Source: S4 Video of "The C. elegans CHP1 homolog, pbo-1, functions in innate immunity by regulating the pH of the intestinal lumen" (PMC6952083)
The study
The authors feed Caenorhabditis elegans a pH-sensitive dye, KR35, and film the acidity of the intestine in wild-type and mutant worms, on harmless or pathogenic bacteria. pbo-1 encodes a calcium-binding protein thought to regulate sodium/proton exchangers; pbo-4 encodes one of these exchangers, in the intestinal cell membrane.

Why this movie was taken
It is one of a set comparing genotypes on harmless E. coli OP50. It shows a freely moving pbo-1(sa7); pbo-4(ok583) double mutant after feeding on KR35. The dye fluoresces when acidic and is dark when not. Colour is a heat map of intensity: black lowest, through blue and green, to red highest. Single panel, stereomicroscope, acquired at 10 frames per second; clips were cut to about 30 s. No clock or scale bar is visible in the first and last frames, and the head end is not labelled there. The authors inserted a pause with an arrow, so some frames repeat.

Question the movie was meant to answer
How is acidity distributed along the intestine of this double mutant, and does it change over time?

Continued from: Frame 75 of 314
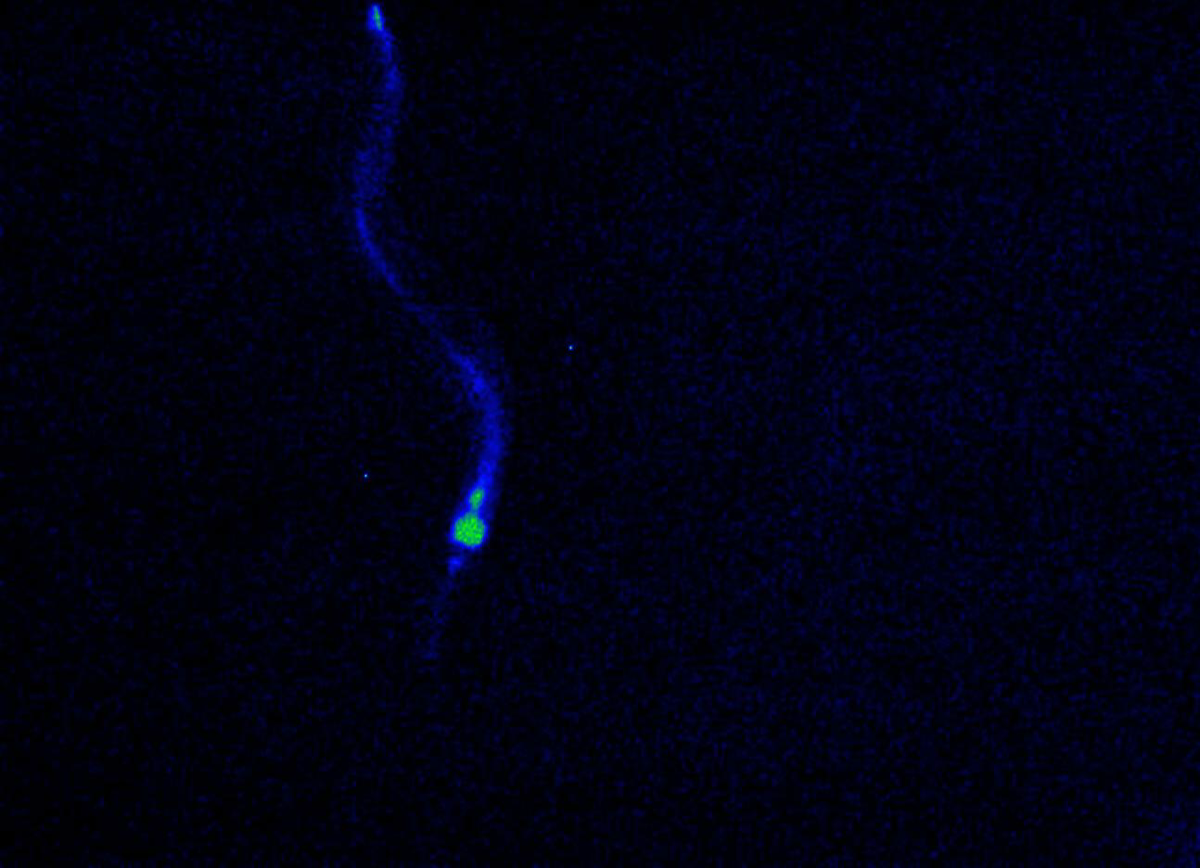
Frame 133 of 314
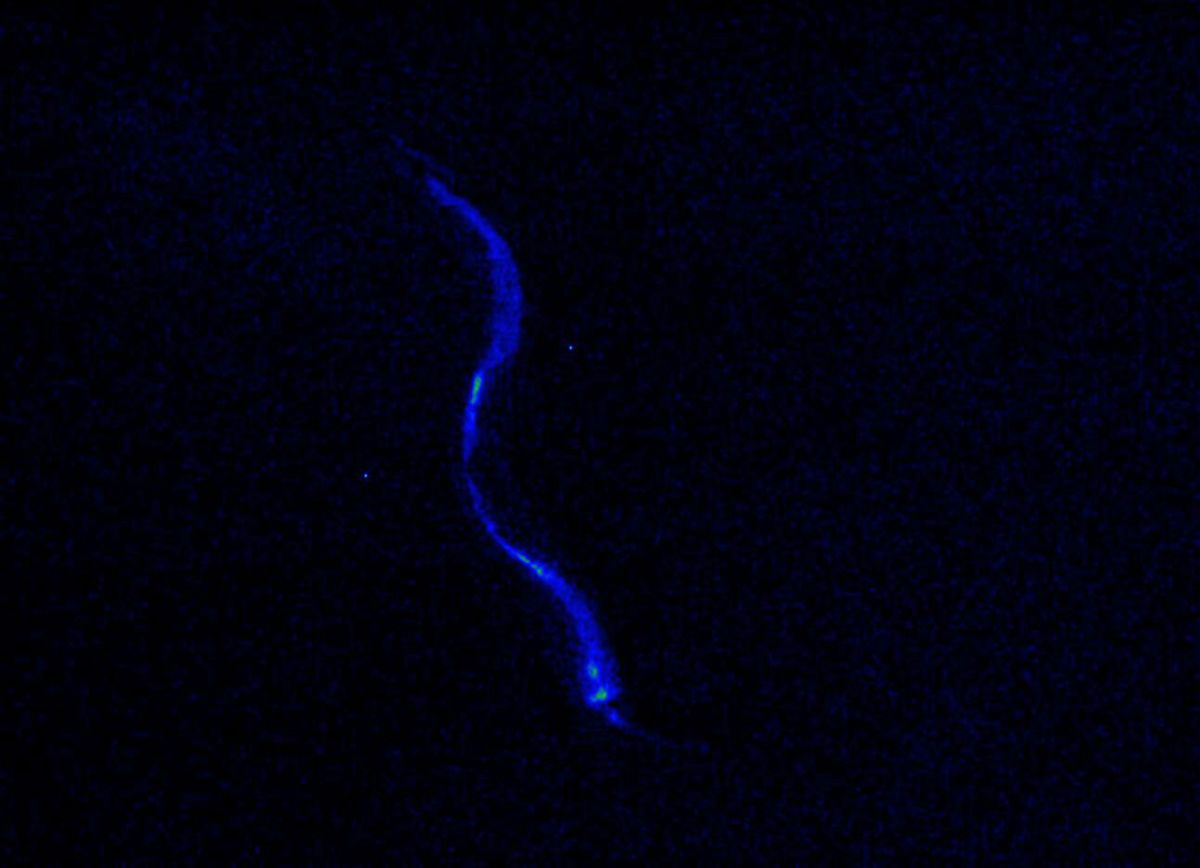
The double mutant probably defecates here, and the strong acid signal at the front of its gut collapses at about the same time. After its pause the animal backs up by roughly an eighth of its gut length, and KR35 in the bulb falls sharply within about 0.5 s. When the tail comes back into view, the last bright spot at the posterior tip has gone and a faint streak lies just behind the tail, where none showed about 2.5 s earlier. The streak is most likely expelled gut content. In other work, worms tend to back up just before expulsion, and pbo-4 mutants keep some of this retreat (PMC4657007). The tail was out of view during the reversal, so I saw neither the expulsion nor whether the posterior body contracted.

The bulb then stays weak, with two small specks, while narrow streaks at the rear of the anterior gut and just ahead of the posterior segment strengthen, which argues against general defocus. The front had been acidic since the start, longer than the 3–7 s it lasts in wild type (PMC9374441), so this is not the end of a normal anterior episode. A squeezed lumen, dye pushed backward or alkalinization could explain the loss, and I see no wave travelling back.

The authors' arrow marks the anterior gut, as it does for the maximum anterior transition in their other clips, although the signal there is low. The image is frozen for about 3 s, so its sameness says nothing about stability.

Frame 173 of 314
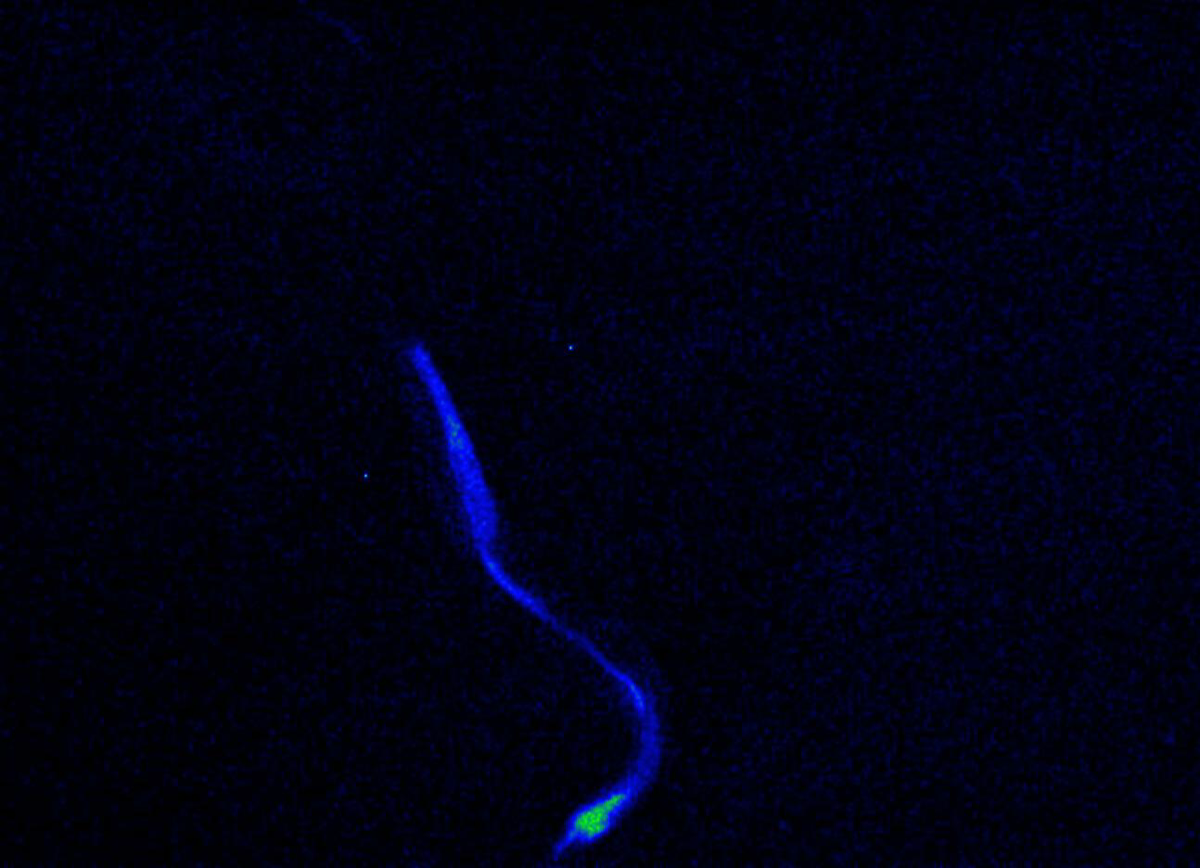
The double mutant regains strong acidity at the front of its intestine as it starts to crawl forward again. KR35 grows from two specks into a connected patch in the most anterior gut within about 1 s, then persists until the head leaves view. After the stage is recentred, the patch is still large, about 4 s after this interval began. The faint streak stays fixed on the substrate while the tail pulls away from it, so it lies outside the body and supports the idea that gut contents were expelled. Moving forward after expulsion is also typical in other work (PMC4657007).

Leaving out the authors' pause, the front was weak for only about 3 s. In wild type a bright front is the brief state; here the weak front is, so this mutant's anterior lumen probably stays acidic at rest and dips around defecation.

No bright front arrives from the posterior. The signal builds in place, while the mid-gut stays a thin thread and the streak ahead of the posterior segment fades. Local proton secretion by V-ATPase could restore acidity there, but dye flowing back or the lumen reopening after a squeeze would look similar. The posterior segment stays diffuse and moderately bright, with a few faint specks, so the anterior rise draws no obvious signal from it.

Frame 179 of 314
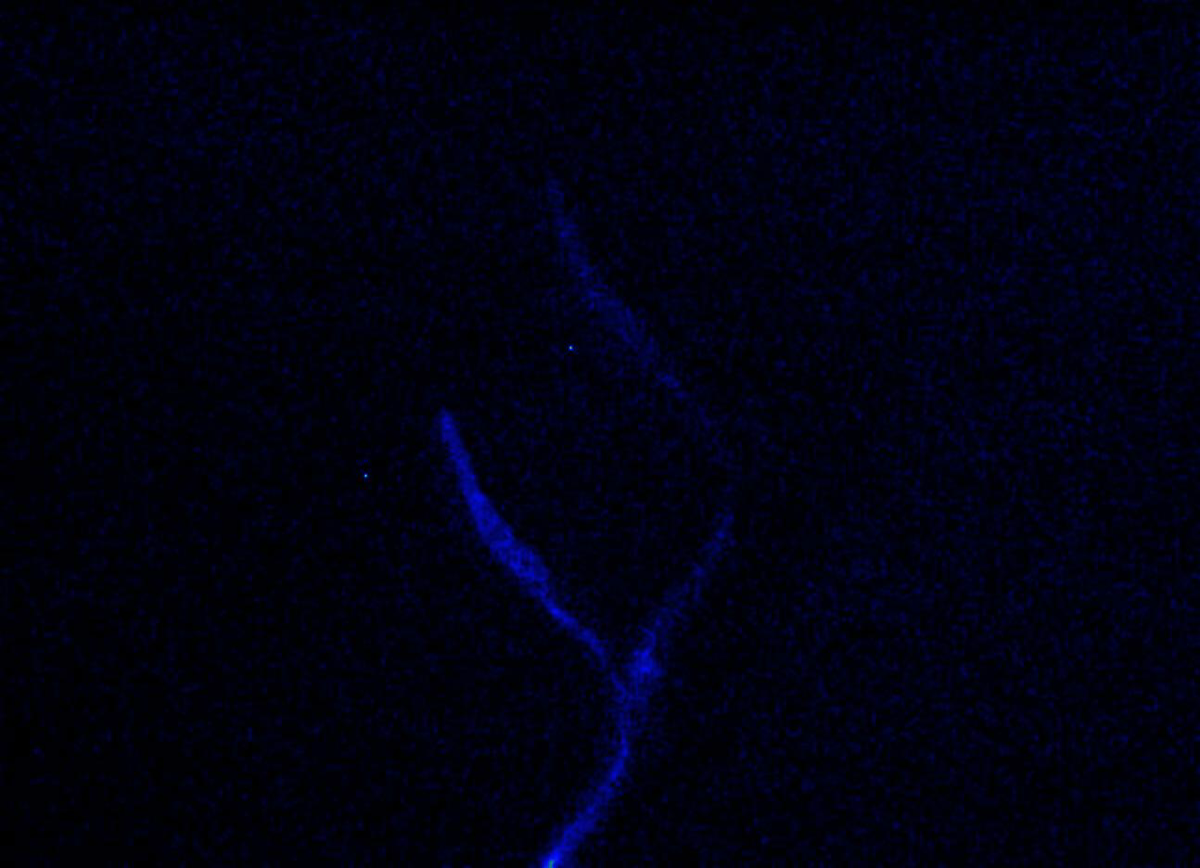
The double mutant keeps crawling forward with strong acidity at the front of its intestine, and I see no real change in the gut's acid pattern over this 0.6 s. KR35 stays intense in the anterior bulb until the head and then the bulb slip out of view, so the shrinking bright area reflects lost view, not alkalinization. The posterior segment stays diffuse and moderately bright as it follows through the bend. Small specks within it and at its front edge brighten and fade between neighbouring frames, too little to count as acid movement.

The final dimming and forked outline come from the stage moving during the exposure, which records the same gut at two positions. In the fainter copy, the swelling near the fork lies where the shifted bulb should be and is that copy's strongest part. This fits continued anterior acidity, but the copies nearly overlap there, so its strength cannot be judged.

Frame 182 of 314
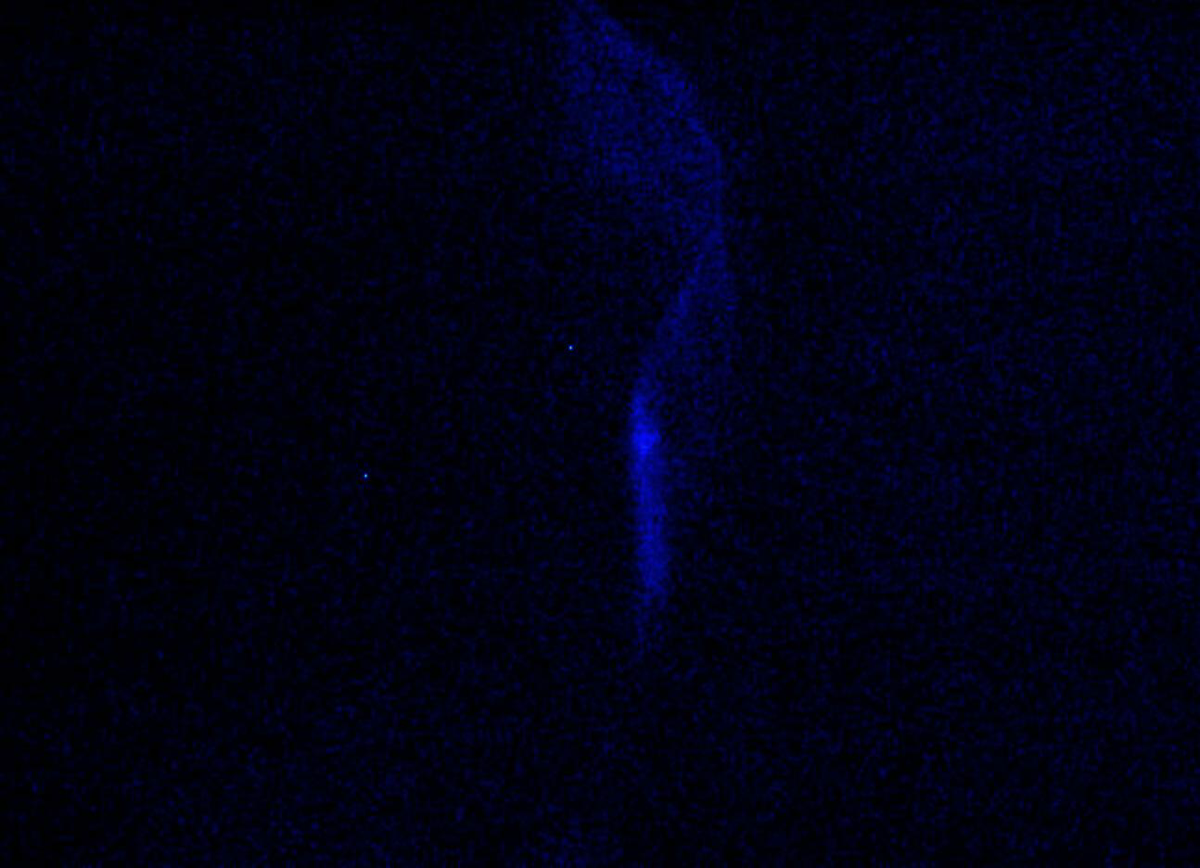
The front of the double mutant's intestine is still strongly acidic once the stage has stopped. KR35 is intense in the anterior bulb and in a tapering streak just behind it, and the bulb sits where the fainter copy had its swelling. That confirms the swelling was the shifted bulb, and that its acidity lasted through the recentring.

The animal then crawls forward along its own track, with the pharyngeal extension curving to one side ahead of the bulb. The posterior segment stays moderately acidic, with a few slightly brighter spots, and the mid-gut remains a thin thread. It is faintest around the apex of a body bend, where bending may narrow the lumen, though weaker acidity is also possible. No acid front passes between the two ends.

The final dimming is another stage movement. The bulb's light is smeared into a streak and remains the strongest signal, so this is not alkalinization.

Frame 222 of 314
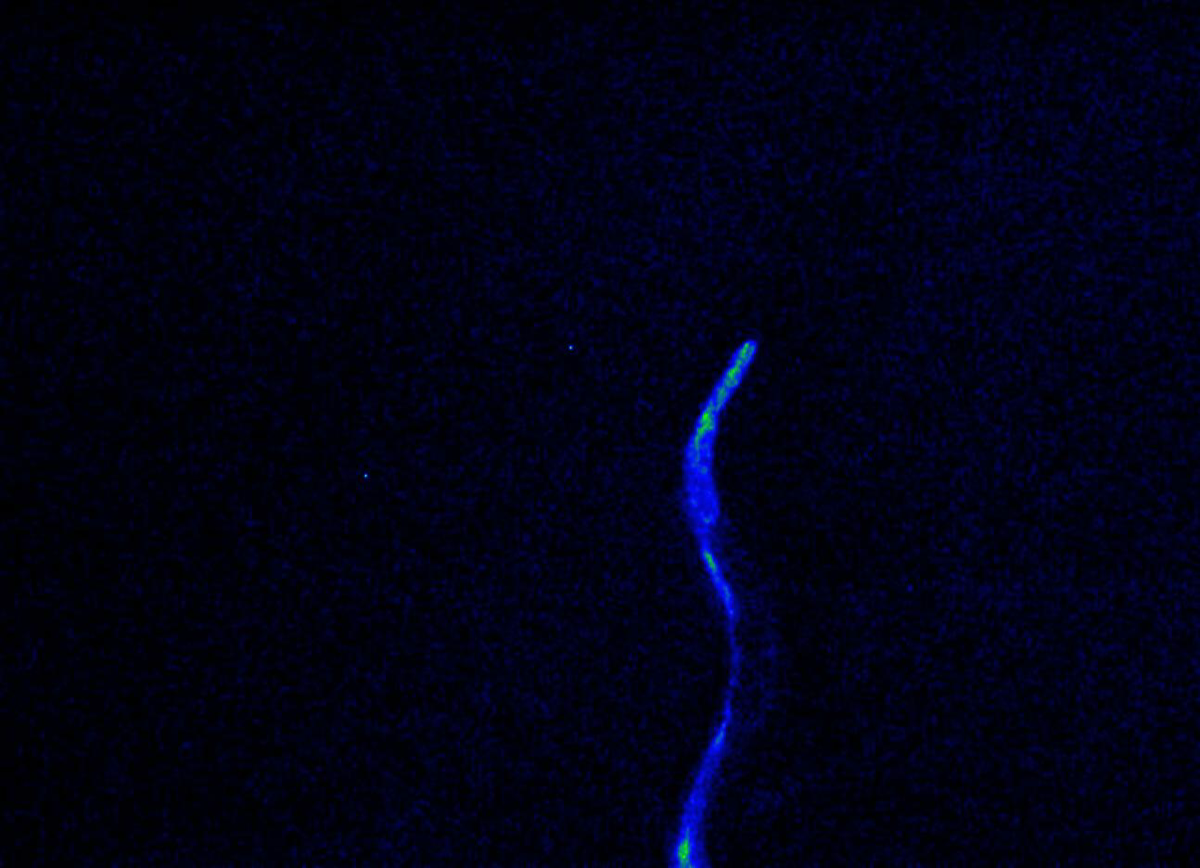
The double mutant keeps strong acidity at the front of its intestine as it crawls forward, while its posterior gut partly regains signal. KR35 fills the anterior bulb and the tapering lumen behind it until the bulb reaches the edge of view. The pharyngeal extension swings from one side to the other and the anterior gut follows. The faint double image midway is another stage movement, so its dimming is not alkalinization.

Over the last 2–3 s, the diffuse posterior segment gains a broken, brighter line reaching nearly to its tip, and the patch just ahead of it reappears at its former place along the gut. This could be renewed luminal acidification. However, the posterior body also straightens and moves away from the edge of view, so lumen shape, focus or illumination may contribute. The bulb stays strong while visible and the mid-gut remains a thin thread, so I see no acid transferring between the ends, nor any clear posterior body contraction.

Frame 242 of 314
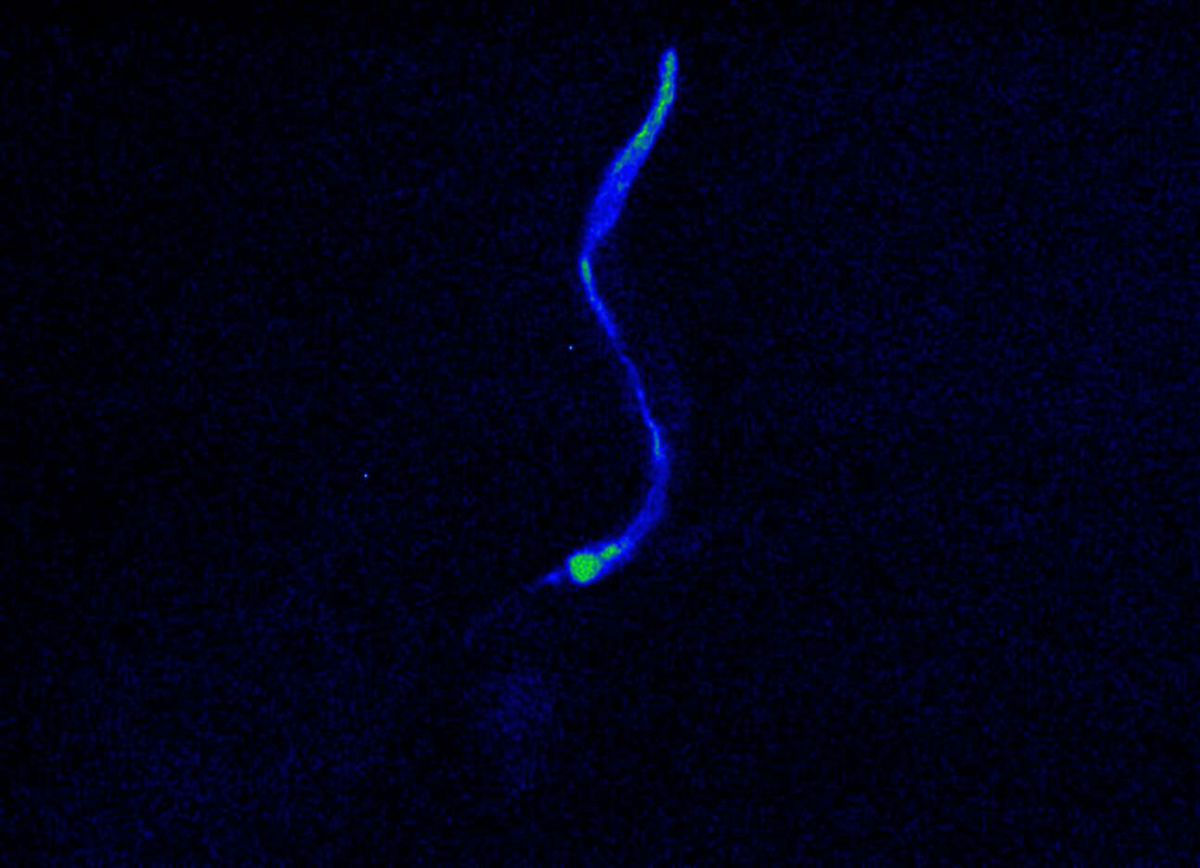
The double mutant backs up, pauses, then crawls forward in a new direction, and its intestine keeps both ends acidic throughout. After the stage is recentred, the gut slides backward for about 0.7 s while a faint patch, probably on the substrate, stays put. The spot ahead of the posterior segment passes tailward through a nearly fixed body bend, as when muscle contraction runs from tail to head. The patch and worm then jump together, so that later shift is mostly stage movement. The pharyngeal extension swings aside and the anterior gut turns after it.

KR35 stays strong in the anterior bulb, and the line in the posterior segment persists as that region curves, straightens and nears the edge of view. This weakens posture or edge illumination as the cause of its earlier return and favours renewed acidity or more dye there, although focus remains possible. The mid-gut stays a thin thread. I see neither an acid front nor abrupt posterior shortening.

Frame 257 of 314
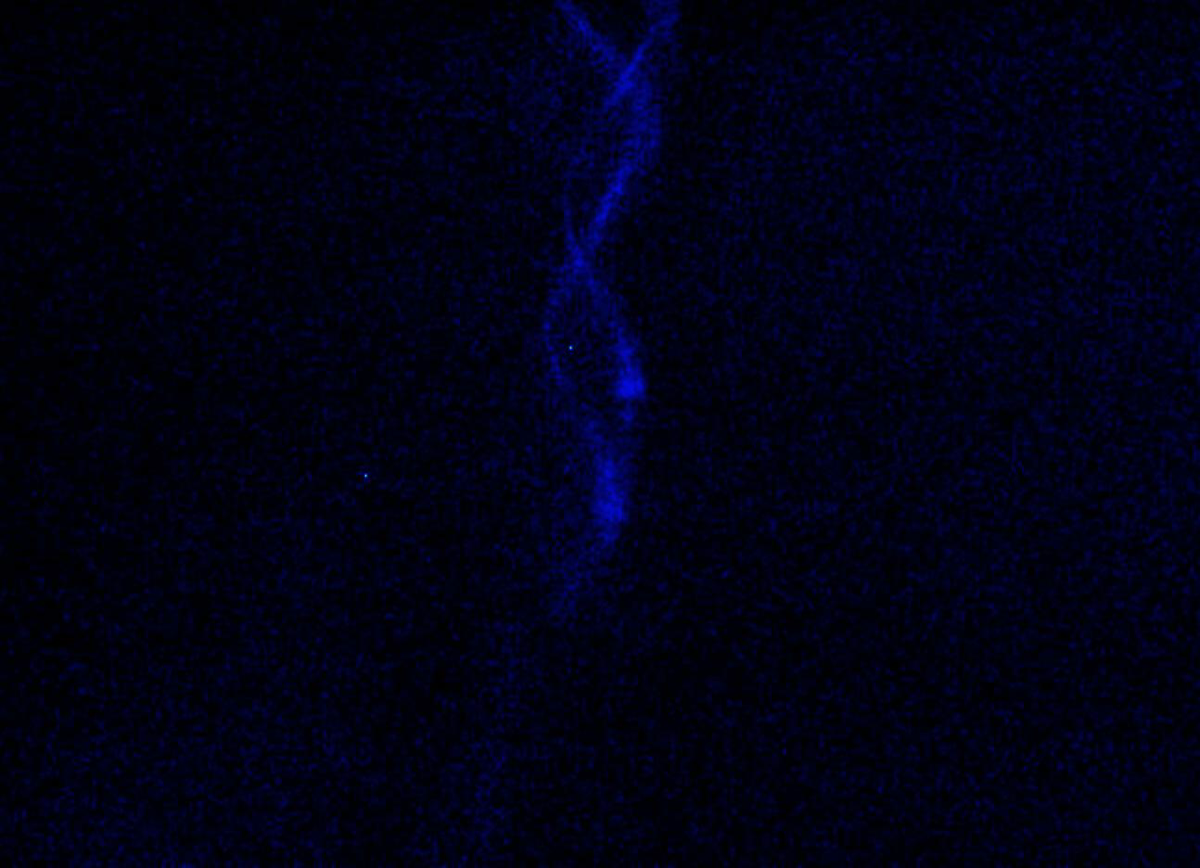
The double mutant pauses, then reverses, while the front of its intestine stays strongly acidic. After about 0.3 s almost at rest, the bulb retreats tailward along the path the gut had occupied, covering roughly a quarter of the gut's length in about 1 s. The faint substrate patch holds still at first and again between later views, so this is real locomotion with a stage shift in between. In other work, such reversals are driven by A-type motor neurons, which send body-wall muscle contractions from tail to head.

KR35 remains intense in the bulb. The streak behind it lengthens and joins the bulb, then partly separates again as the anterior gut straightens, which probably reflects lumen shape rather than pH. The mid-gut stays thin, and the patch ahead of the posterior segment keeps its place along the gut.

Most of the posterior segment leaves view, so neither its acidity nor any posterior contraction can be judged. The final dimming comes with two offset outlines of the gut, so it is stage movement, not alkalinization.

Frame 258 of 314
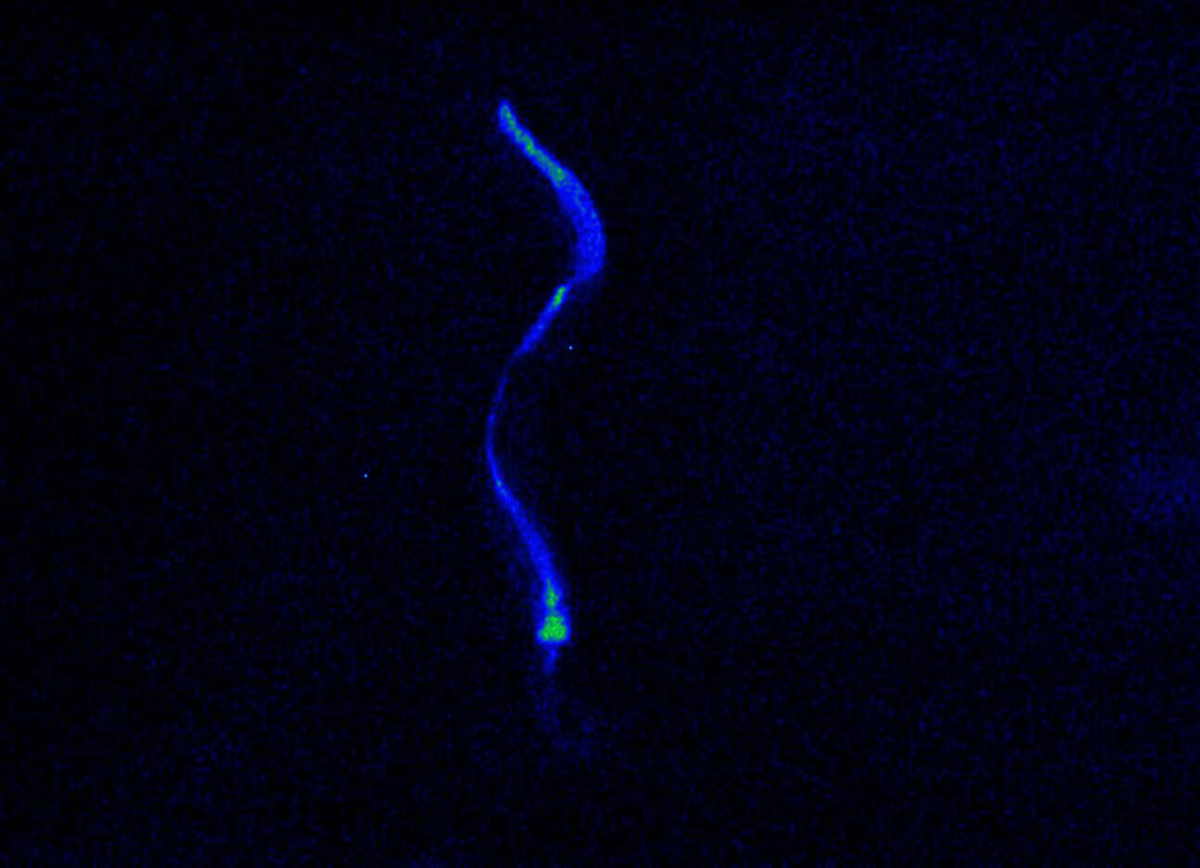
The double mutant's intestine is still acidic at both ends, and the sharp image confirms that the previous dimming was stage movement. KR35 is back at once in the anterior bulb and in the short streak behind it, too fast and too uniform along the gut for re-acidification. A faint pharyngeal extension lies beyond the bulb, as before.

The posterior segment is fully visible again after its time out of view. Its rear half holds a bright, slightly broken line reaching almost to the tip, so the signal regained earlier is there again. The front half, around a body bend, is wider and more diffuse, perhaps because dye is spread across a broader lumen or lies out of focus, though weaker acidity is possible.

The patch ahead of this segment and the thin mid-gut keep their places, so nothing suggests that acidity has moved forward. I cannot exclude a brief posterior change or contraction while that region was hidden.

